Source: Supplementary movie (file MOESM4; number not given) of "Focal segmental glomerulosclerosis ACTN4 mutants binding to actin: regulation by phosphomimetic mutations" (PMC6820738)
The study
The authors express human ACTN4 carrying kidney-disease (FSGS) mutations in the actin binding domain (such as K255E), or the artificial mutation Y265E, with or without glutamic acid at tyrosines 4 and 31 to mimic phosphorylation. They test actin binding, location in the cell and cell migration in fibroblasts, melanoma cells and podocytes.

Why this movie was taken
It appears to belong to the live cell tracking assay. Cells were transiently transfected for 16 h with eGFP-tagged ACTN4, then imaged by fluorescence microscopy at 37 °C every 10 min for 6 h, which fits the 37 frames. Single panel; the grey signal is presumably the eGFP tag, so only expressing cells are seen. Which ACTN4 version is shown is not stated; the cells are probably WM1158 human melanoma, but this is unsure. No clock, label or scale bar is seen in the frames checked.

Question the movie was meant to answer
How does a cell expressing this ACTN4 version move and change shape over time, and how is the tagged protein distributed in it?

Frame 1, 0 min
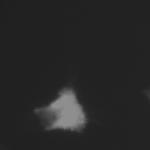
The cell filmed here is an adherent, probably melanoma, cell that crawls by polymerising actin at its front, anchoring the new network through adhesions and pulling its rear in with myosin. Alpha-actinin-4 works in this machinery as an antiparallel dimer with an actin-binding domain at each end, so it bundles filaments, and it also ties them to integrin adhesions. Crosslinks must hold long enough to carry force yet release for remodelling. In other work, K255E binds actin more tightly than wild type; the experiment asks how such changes, or mimicked tyrosine phosphorylation, alter migration. Which version this cell carries is unknown.

At the start the cell is spread and polygonal, with eGFP-ACTN4 filling a bright central body. Two pointed corners on one flank hold a much dimmer sheet between them, probably a thin lamella pinned at adhesions; the short serrations along the lower edge may be small protrusions or retraction fibres. The body is so evenly bright, perhaps saturated, that cell thickness and protein enrichment cannot be separated, and no stress fibres or adhesions are resolved. A weakly expressing neighbour just enters the field, and untransfected cells would be invisible. One frame cannot yet show which side leads.

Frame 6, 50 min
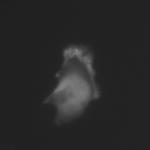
The cell has broken its stalemate and polarised, building one dominant front. It mostly holds its polygon at first, though one corner inches out by 10 min and the lower one ruffles by 20 min; both carry ruffled lobes at 30 min. By 40 min the lower lobe has gone, although it ruffled first, while the upper has widened into a fan, which by 50 min has advanced much further. This looks like competition between fronts, in which Rac-driven Arp2/3 actin assembly probably reinforces the winner while limited actin or membrane tension starves the loser; an early start did not decide it.

eGFP-ACTN4 now marks the advancing rim more strongly than the dim lamella behind it, which fits recruitment to newly assembled actin, although upfolded ruffles would also brighten the edge. The body follows the fan, while the pointed flank corners trail, probably still held by adhesions, so the dim sheet between them was not the leading edge. The body's dimming may reflect spreading, as the cell's footprint has grown by about 60%; focus could contribute, but the whole-cell signal does not fall, so bleaching alone is unlikely.

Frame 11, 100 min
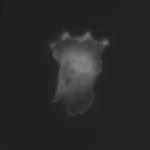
The cell keeps its polarity but advances in bursts: its front assembles, collapses and rebuilds. By 60 min the fan has shrunk back and lost its eGFP-ACTN4-rich rim; a ruffled rim returns by 70 min, weakens at 80 min, then reforms broader at 90 min. Protrusion is probably alternating with myosin pull and failed adhesion, though 10-min sampling cannot give the cycle's period. ACTN4 enrichment comes and goes with the front, as expected if it is recruited and released as actin turns over. The body brightens again at 60 and 80 min, when the front is small, and the whole-cell signal rises by about 11% from 50 to 100 min, so bleaching does not explain its dimming; spreading or focus is likelier. The rise may reflect continuing expression after transfection.

At 100 min the leading edge has advanced further and bows inward between ACTN4-rich points, as expected if adhesions pin it under tension, although the points could be ruffle remnants. The bright body has moved forward. One flank corner is lost by 80 min; the other stays almost fixed beside a rear that creeps in until 80 min, then stalls and thins, stretching the cell. A bright streak leads to the fixed corner from 60 to 90 min, perhaps actin under tension or a thick fold.

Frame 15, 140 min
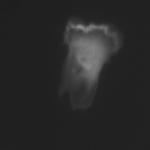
The cell steers and starts freeing its back. Assembly shifts along the front: by 110 min eGFP-ACTN4 lines the front and flank on the side away from the trailing corner, while the opposite shoulder withdraws, turning the cell toward that side. The enrichment breaks into patches at 120 min and nearly vanishes at 130 min, with little net advance. At 140 min the front surges again with a broad ACTN4-rich band.

This band sits behind a dimmer margin, most clearly in the side lobe, so the protein is not strictly at the edge. A ruffle folding backward, or an actin arc drawn rearward, would fit; the first would also add brightness through thickness alone.

The rear creeps forward until 130 min, even while the front stalls. The trailing corner, previously almost fixed, now slides inward and fades, probably as myosin-driven tension loosens its adhesions. The bright body and its dark, probably vesicular, inclusions move forward, leaving a thin tail that still resists.

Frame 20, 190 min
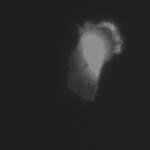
The cell shortens and redirects its front toward the side away from the trailing corner, with little net advance. The broad front of 140 min splits by 150 min: eGFP-ACTN4 remains at one pointed corner and along the opposite side lobe, with an inward-bowed, poorly enriched edge between them, as expected if adhesions pin the two ends. Both rims thin and become beaded, then nearly vanish at 180 min as the old corner withdraws. By 190 min the side lobe alone rebuilds a thick ACTN4-rich band, re-extending to about its 140 min reach. Probably Rac-driven assembly now favours this side, though ruffling could thicken the band.

The rear keeps creeping in while the front stalls, so retraction, probably myosin-driven, does not need simultaneous protrusion. The trailing corner shifts inward and the notch beside it straightens out. From 150 to 180 min the body's signal gathers into a wedge with a sharp, nearly straight border toward the trailing side, running into the tail; this may be a thick, contracted ridge or actin under tension, but the two cannot be told apart. The footprint shrinks by about a fifth by 180 min and the body saturates, fitting a thicker cell. Compaction is not the whole story: at 70 min the cell was smaller yet its body barely reached saturation. More tagged protein, its gathering in the wedge, or focus may also contribute.

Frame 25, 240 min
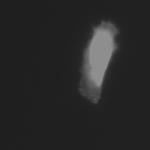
The cell loses its dominant front and draws into a narrow spindle, with almost no net advance. eGFP-ACTN4 first concentrates at the tip of the side lobe at 200 min, then breaks up at 210 min. By 220 min it lines nearly the whole front, with a bright knob at the lobe's base that could be a folded ruffle. Within 10 min the rim is gone and the lobe is shrinking; by 240 min only a small, dim cap remains. That rapid loss fits exchangeable ACTN4 leaving as front actin disassembles or is pulled back, probably after adhesions fail.

The rear tip stays nearly fixed, so the earlier rear creep has stalled there, while the trailing flank steadily moves inward. The saturated body extends rearward, suggesting that the contracting cell gathers its lamella into a thicker body, though focus could contribute. Faint ridges at the brighter tail could be contraction folds or new ruffles; polarity reversal is not yet established.

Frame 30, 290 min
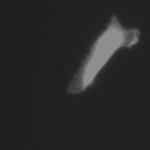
The cell repolarises within 10 min and turns by choosing one flank of its new front. By 250 min a scalloped rim rich in eGFP-ACTN4 runs around the front and side, so the collapse at 240 min had not exhausted its ability to build actin. By 260 min the rim has split: the middle is a dim sheet, a patch fades at one corner, and the lobe on the side away from the old trailing corner keeps its band. That lobe extends until about 280 min, then holds, its rim beaded and rearranging but never lost, probably as ruffles turn over. The abandoned front narrows to a spike whose tip barely moves, probably pinned by adhesions while its sides withdraw.

The stalled rear tip releases between 250 and 260 min. The tail then swings and extends outward opposite the lobe, mostly by 270 min, stretching the cell along a new axis. A soft lobe also flares on the other flank of the rear at 270 min and has largely subsided by 290 min. The rear therefore probably makes weak, brief protrusions, but it builds no lasting ACTN4-rich rim like the front's, which argues against polarity reversal.

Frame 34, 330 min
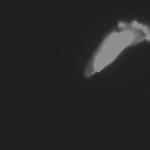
The cell commits to its side lobe and finally moves as a whole along the new axis. Until 310 min it is held in a tug-of-war: the lobe keeps only patchy eGFP-ACTN4 and gains little ground, while the old front's spike frays briefly at 300 min, perhaps trying to protrude again, then narrows with its tip nearly fixed. Between 310 and 320 min the spike disappears into the body as the lobe enlarges with an ACTN4-rich rim. Losing that anchor probably frees the body, but which came first cannot be resolved at this sampling.

By 330 min the lobe has become a broad front with a thick, knobbly ACTN4 band, fitting vigorous actin assembly and ruffling; its far end has left the field. The tail narrows first and starts to retract between 310 and 320 min, in the same interval as the front surge and spike loss. It then moves about twice as far between 320 and 330 min, shortening the body. Most of the rear release thus follows the surge, probably as traction and myosin contraction overcome its remaining adhesions, but whether front or rear moved first is unresolved.

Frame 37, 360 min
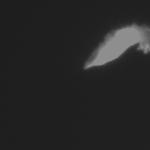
The cell keeps its new axis but again moves in steps: its tail re-anchors while the front turns further. By 340 min the thick eGFP-ACTN4 band of 330 min has broken up, leaving a dim sheet with a bright patch where it leaves the field. The tail tip swings inward in the same 10 min, then holds almost still. The body pauses until 340 min, then inches forward, so the rear is drawn into a sharp point, probably held by remaining adhesions against myosin pull.

From 350 min the sheet widens toward the flank facing away from the old front, and by 360 min a knobbly ACTN4-rich edge lines that side, fitting local actin assembly and ruffling. Small knobs on the opposite flank at 350 min mostly subside, perhaps failed ruffles.

Over six hours, ACTN4 repeatedly gathers at fronts and leaves them within 10 min, so its front pool is renewed with the front rather than fixed in place. This does not measure how tightly it binds: even a strongly bound crosslinker would be lost if its filaments disassembled or the ruffle folded back, and the saturated body hides the rest of the protein. Without a known version or a control, no mutation effect can be assigned.

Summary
The cell crawls by assembling actin at a front, gripping through adhesions and contracting its rear. ACTN4 crosslinks actin and links it to adhesions, but the links must release for the cell to remodel. The cell starts as a polygon without a clear front. Two lobes compete at about 30 min, and one becomes a fan by 50 min. By 100 min the cell is elongated between a front with ACTN4-rich points and a thin, anchored rear. The front then collapses and rebuilds repeatedly, shifting to a side lobe by 190 min and nearly vanishing at 240 min. A new front forms by 250 min, and the side lobe takes over while the old front narrows to a spike (290 min). Between 310 and 330 min the spike is lost, the tail retracts and the body moves along a new axis. At 360 min the pointed tail trails a turning front. Rac, myosin and adhesion dynamics are inferred, not seen.

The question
Partly answered. The movie clearly shows stepwise movement with repeated turning (0, 100, 190, 290 and 360 min): fronts rise and fall within about 10 min, and the rear alternates between holding and releasing. Tagged ACTN4 fills the body and intermittently enriches at fronts: as points at 100 min, a band at 190 min and patches at 290 min. Ruffle thickness may contribute, so true enrichment is likely but unproven. Rim loss does not measure ACTN4 binding, because the actin itself may be lost. Saturation in the body hides any stress fibres or adhesions. In the same paper's companion movies, two cells instead keep smoother, longer-lasting bright margins, so the ragged, short-lived rims here are not universal in this set; the versions are unstated there too. The final front leaves the field, and without a scale bar speed cannot be given. With one cell and no identified control, no mutation effect can be judged.

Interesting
First, new fronts often favour the same flank (110, 190, 260–290 and 350–360 min), so the cell mostly turns one way. These are not independent choices, as one side lobe persists through several, and there are exceptions: the opposite corner is bright at 150 min. This could be memory in the front machinery or chance. Actin chirality is less likely: in patterned fibroblasts, overexpressed ACTN4 greatly reduced the share of chiral cells [PMC9922260]. Confidence is high for the turns, low for a true bias. Test by tracking many cells at graded ACTN4 levels.

Second, front surge, spike loss and the start of tail retraction share one interval (310–320 min), and most of the retraction follows (320–330 min). Front traction may trigger rear release, or rear release may free the front. Confidence is high that they are coupled in time, low in order and causation. Test with faster imaging of paxillin, traction force microscopy and local Rac activation.

Third, whole-cell tagged signal rises by about 26% from 50 to 140 min, when the body is little clipped, while the companion cells with usable totals stay flat or fall slightly. The cell is probably still accumulating ACTN4, so body brightness is not a pure readout of thickness: at equal footprint the body is hardly saturated at 90 min but heavily saturated at 220 min. Thickening, focus or ACTN4 gathering on contractile actin may add to this. Confidence is high that the signal rises, moderate that it is expression. Test with unsaturated confocal stacks, dividing ACTN4 by a cytosolic volume marker.

